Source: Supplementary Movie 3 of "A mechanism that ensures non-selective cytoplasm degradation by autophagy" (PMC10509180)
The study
The authors ask how the membrane that encloses cytoplasm during autophagy in Saccharomyces cerevisiae takes in its contents, and what a sorting nexin complex (Atg24 with Atg20 or Snx41) does in it. As cargo of known size they express two foreign bacterial proteins fused to GFP: Dps (assembles from 12 subunits) and RibH (assembles from 60 subunits). The fused particles are expected to be about 20 nm and 25 nm across.

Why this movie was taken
It is a check on the two model particles themselves in living cells. Left panel, labelled Dps: cells expressing Dps–GFP. Right panel, labelled RibH: cells expressing RibH–GFP. The grey signal is GFP fluorescence (488 nm laser, 150× objective). Cells were grown to mid-log phase; no drug treatment is mentioned for this movie, and the strain's genotype is not stated. 100 frames, 32.65 ms apart, about 3.2 s in all if played as recorded. No scale bar or clock.

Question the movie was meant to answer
How is each GFP-tagged particle distributed inside the cells, and how does its signal behave over time?

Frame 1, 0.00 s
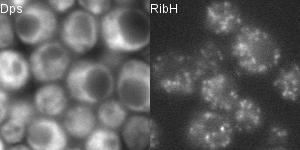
These budding yeast cells carry two foreign protein shells as size-defined test cargo for autophagy, in which a cup-shaped membrane grows around cytoplasm, closes into an autophagosome and delivers its contents to the vacuole for breakdown. Cargo must get past the cup's rim before closure, so particles of known size can test what limits entry and whether the Atg24 complexes matter. That test only works if the particles are dispersed and mobile in the cytosol, which this 3-second recording can check. Cells in mid-log growth, with no treatment mentioned, should have little bulk autophagy.

Dps–GFP fills the cytoplasm almost continuously and is depleted from large round compartments, most likely vacuoles, that push the cytoplasm into crescents. The haze inside them is probably out-of-focus cytosol, so it is not evidence of delivery. Cells also differ in brightness, probably through expression level and focal depth.

RibH–GFP instead appears as many discrete puncta of uneven brightness scattered through the cytoplasm, sparser over a probable vacuole in one large cell. With up to 60 GFPs per shell, single particles could be visible, whereas 12-GFP Dps particles may be too dim, numerous or fast to resolve. The brightest puncta could be overlapping shells or clusters; a still frame cannot tell, nor show mobility.

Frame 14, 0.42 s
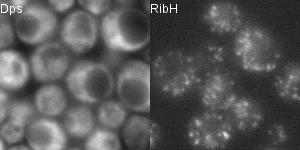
The RibH–GFP particles are mobile: within each cell their pattern keeps only about half its likeness from one 33-ms frame to the next and little of it after 0.2 s, while the cells themselves stay put. Of the two brightest puncta in the large lower cell, one has lost half its brightness by 0.07 s and the other holds until about 0.10 s, and a new bright spot appears there at 0.39 s, which argues against large, anchored clusters in that cell. Shells briefly overlapping, or drifting in and out of focus, would explain this better. Crowding lasts longer in the large upper cell, where the cytosol opposite the probable vacuole holds a patch about twice as bright as the cell's median until 0.33 s; thick cytosol or a slower group of shells could do this. No puncta stream in a common direction, so thermal diffusion through crowded cytoplasm is the likely driver. In fission yeast, 40-nm particles diffuse at about 0.3 µm²/s (PMC10027447), roughly 0.3 µm in 70 ms, and smaller RibH shells should move at least as far.

Dps–GFP keeps its distribution, and its vacuoles hold their positions. Its haze is not static, though: a faint mottling in the cytosol renews itself within two or three frames and is much weaker over the vacuoles. Many dim, exchanging particles probably produce it, too numerous to see singly. Both signals fall by about a tenth by 0.42 s, probably through photobleaching.

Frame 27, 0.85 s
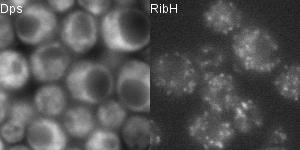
RibH–GFP particles keep mixing within each cell, but a minority now keep their place far longer than the rest. In the smaller cell touching the large lower one, a patch condenses into a single intense spot at 0.52–0.55 s and splits into two groups by 0.65 s, and both sites are still bright at 0.85 s. At the large lower cell's edge, a compact spot can be followed in every frame from 0.42 to about 0.8 s, staying within a small fraction of the cell's width, brightest at 0.62–0.65 s and then fading. Changing overlap, or bobbing through focus, fits these brightness changes better than assembly and breakdown. Persistence of 0.3–0.4 s, when most of the pattern is lost within 0.2 s, points to slow shells, organelles that pen particles in, or a few small mobile clusters; only large, anchored clusters look unlikely.

RibH stays sparse over the probable vacuole in the large upper cell. Dps–GFP remains smooth and excluded from vacuoles, with no lasting bright aggregates emerging.

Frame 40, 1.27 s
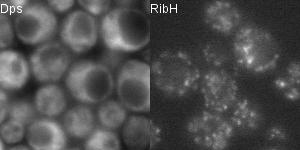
RibH-GFP particles keep exchanging neighbours, and the one region with local memory now loses it. In the smaller cell beside the large lower one, the bright patch spreads at 0.91 s, gathers into one intense spot at 1.04 s, then breaks up into ordinary scattered puncta by 1.27 s. A region that stays bright for about half a second and then disperses fits particles lingering in a cytoplasmic pocket better than a durable aggregate, although a small cluster leaving focus is still possible. In the large upper cell, new bright spots appear beside the probable vacuole by 1.27 s, too quickly for new synthesis; particles probably crowded together or moved into focus.

That cell's particles again trace a thin arc along its far edge, as they did near 0.4 s, probably in the narrow cytosol between vacuole and plasma membrane. The large cell at the left likewise shows a peripheral ring around a dimmer off-centre region, which fills partly with haze near 0.9 s and is clear again by 1.1–1.2 s. This suggests another vacuole, or a nucleus, that excludes RibH.

Dps–GFP remains smooth and excluded from vacuoles.

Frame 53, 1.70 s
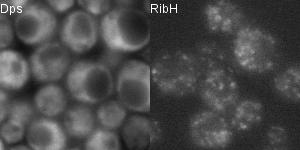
RibH–GFP particles keep reshuffling, and the small cell beside the large lower one regains local memory. A group on one side of it stays bright from 1.40 to 1.63 s, changing shape at each step, and is weaker at 1.70 s, when the brightest spot lies elsewhere. Recurrence after the 1.27 s dispersal fits a cytoplasmic pocket that particles repeatedly enter and linger in, though a small cluster returning to focus remains possible. The cell cut by the field's edge holds the most intense spot of this interval, close to one place until about 1.47 s.

In the large upper cell, the intense spots beside the probable vacuole break up from 1.34 s, so that crowding was temporary. The sparser signal over the vacuole persists, as expected of a stable membrane barrier.

The large left cell's ring becomes uneven, with puncta gathering in one half by 1.40 s, but its off-centre region stays depleted, at about two-thirds of the brightness of the surrounding cytosol. Particles change places around a stable excluded volume, probably a vacuole or nucleus partly outside the focal plane; puncta that seem to cross it could lie above or below.

Dps–GFP stays smooth and vacuole-excluded.

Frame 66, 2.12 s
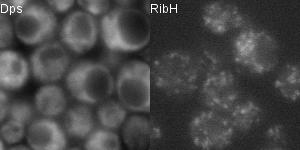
RibH–GFP particles keep wandering through the cytosol, and the small cell beside the large lower one shifts its bright site. Its signal evens out at 1.76 s, resolves into separate round puncta by 1.89 s, gathers into an intense spot at 1.99 s on the side opposite the 1.40–1.63 s group, and spreads again by 2.06 s. The new spot lies almost where this cell's first intense spot sat at 0.55 s. More than one site can therefore crowd, and one may be revisited; chance encounters, movement through focus or a mobile cluster would all allow this.

In the large upper cell, RibH concentrates in the cytosol beside the probable vacuole, reaching more than twice the cell's median brightness at 1.96–2.16 s, while the vacuole's sparse signal becomes clearer by 2.12 s. The changing puncta beside this stable boundary suggest free mixing limited by the vacuolar membrane.

The large left cell's peripheral ring is even again at 2.06 s around its dimmer interior, as expected if a vacuole or nucleus excludes RibH there.

Dps–GFP remains evenly cytosolic and vacuole-excluded.

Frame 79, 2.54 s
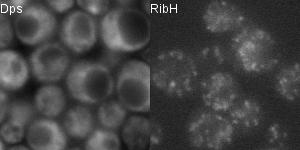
RibH–GFP particles keep diffusing without settling, and brief bright encounters now appear in the central cell above the large lower one. An intense spot near one side at 2.19 s is no longer distinct by 2.25 s, and another at the opposite edge flares at 2.41–2.45 s where a weaker signal had lingered, then gives way to scattered puncta by 2.48 s. If RibH diffuses at the few tenths of a µm²/s mentioned earlier, a particle would cross a diffraction-limited spot in roughly 50 ms. Such short-lived brightness therefore fits overlap or passage through focus, though a mobile cluster could do the same. Not all spots are so brief: one at the large upper cell's edge holds its place until about 2.35 s, as a slow shell or a small cluster would.

The large left cell's puncta again outline a dimmer interior from 2.41 to 2.54 s, consistent with a stable organelle.

Dps–GFP stays smooth, with the same depleted compartments. The large round ones remain probable vacuoles, but smaller, fainter ones could be nuclei: a 177-kDa reporter is already kept out of yeast nuclei (PMC10376917), so assembled Dps particles should be too. A nucleus could likewise explain the left RibH cell's dim interior.

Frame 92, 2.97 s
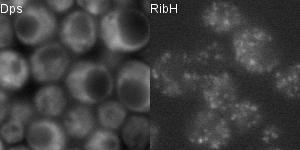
RibH–GFP particles keep mixing through the cytosol, but the central cell's lower flank now stays bright longer than in its earlier brief encounters. Two sites a small fraction of the cell's width apart take turns: one is bright to 2.74 s, fades at 2.78 s, and a neighbour then holds from 2.81 to 2.97 s, weakening by the end. Free diffusion at the rate quoted earlier would allow a shell to hop that far between frames, so this could be one particle or small cluster. Successive shells visiting the same stretch of cytosol fit the gap at least as well.

In the large left cell, puncta again line the periphery around a dimmer interior, clearest at 2.74 and 2.90 s. Repeated return to this pattern makes chance less likely and favours a vacuole or nucleus.

Dps–GFP remains smooth, dimming slowly, with its depleted compartments unchanged. Neither particle has settled into a lasting large aggregate, which supports their use as dispersed cargo, although single Dps particles cannot be followed here.

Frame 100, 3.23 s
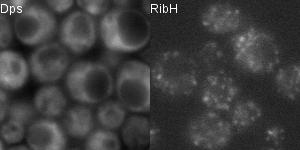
RibH–GFP particles end the recording still mixing through the cytosol, although the central cell's lower flank keeps its local memory. That region draws out into a streak at 3.00 s, becomes compact at 3.07 s, and brightens further to 3.23 s, so it has stayed well above the cell's average for about half a second. Its bright spots have changed position and faded in between, so slowly exchanging particles in a confined pocket now seem likelier than one freely diffusing shell; a small mobile cluster is not excluded. By contrast, the bright spot at the large lower cell's edge drifts along that edge from 3.00 s and is lost after about 3.13 s. The smallest, dimmest cell gains an intense spot at 3.13 s that is still there at the end.

In the large upper cell, particles again trace a thin rim around the sparse region at 3.20 and 3.23 s, supporting a vacuole bordered by narrow cytosol. The large left cell's dim interior also returns.

Dps–GFP keeps its distribution but has dimmed by about 40% since the start, as has RibH, probably through photobleaching. Over 3 seconds, RibH behaves as mostly mobile, dispersed cytosolic cargo; Dps is smoothly distributed with a faint, renewing texture, but its particle size and assembly are not resolved here.

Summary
Both foreign shells stay in the cytosol, where organelle membranes confine them and an autophagosome could later enclose them. No autophagosome formation or vacuolar delivery is recognisable in these 3.2 s. RibH–GFP forms discrete puncta whose pattern keeps about half its likeness after 33 ms and little after 0.2 s, without directed streaming, as expected for thermal diffusion in crowded cytoplasm. The brightest puncta in the large lower cell at 0.00 s are lost by about 0.13 s. A minority of bright sites last 0.2–0.5 s: in its small neighbour (0.49–1.04 s and 1.40–1.63 s), at the large upper cell's edge (2.02–2.35 s) and on the central cell's lower flank (about 2.65–3.23 s). RibH stays sparse over the probable vacuole in the large upper cell throughout, with particles moving along a narrow rim at its far edge. The large left cell also keeps a depleted region in every frame, even when its peripheral ring is uneven.

Dps–GFP remains smooth around large, stable, probable vacuoles, with a faint cytosolic mottling that renews within about 0.1 s. Both signals dim by about 40%, probably by photobleaching, and some small Dps cells show a slightly clearer dim centre by 3.23 s, through organelle movement or focus drift.

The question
The movie answers this largely for RibH and partly for Dps. Distribution is clear: Dps is diffuse and RibH punctate at 0.00 s and still so at 3.23 s, and both are depleted from probable vacuoles. RibH behaviour over time is also clear: its puncta exchange positions throughout (compare 0.00, 0.85, 1.70, 2.54 and 3.23 s), so most particles are mobile and dispersed. Dps keeps its pattern while dimming. Its faint fluctuations, several times weaker over vacuoles, suggest that it moves too, but single particles cannot be followed, so its diffusion rate is unresolved. Without a scale bar or brightness calibration, neither particle's size nor its assembly can be confirmed. The two panels show different cells, perhaps at different expression levels, which limits direct comparison.

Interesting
A few RibH sites outlast the general reshuffling. On the central cell's lower flank (about 2.65–3.23 s), neighbouring spots replace each other within one bright region, which favours particles penned between organelles over a single cluster. Confidence is low to moderate, because crowded spots can be confused even between successive frames. Lower expression, faster imaging, and ER and vacuole markers would test it.

Some Dps cells contain small, weakly depleted compartments, slightly clearer in certain small cells by 3.23 s. They could be nuclei: exclusion would suggest assembled shells, whereas free entry would suggest small subunits. In other yeast work a 177-kDa reporter is already kept out of nuclei (PMC10376917). Confidence is low, since small vacuoles would look similar. Nuclear and vacuolar markers with optical sectioning would separate these.

RibH puncta differ in brightness even within a cell. This could reflect incomplete shells, clusters, overlap or focal depth. I am confident of the variation but not its cause. Comparing punctum brightness with a GFP standard of known copy number, and electron microscopy of purified particles, would help.

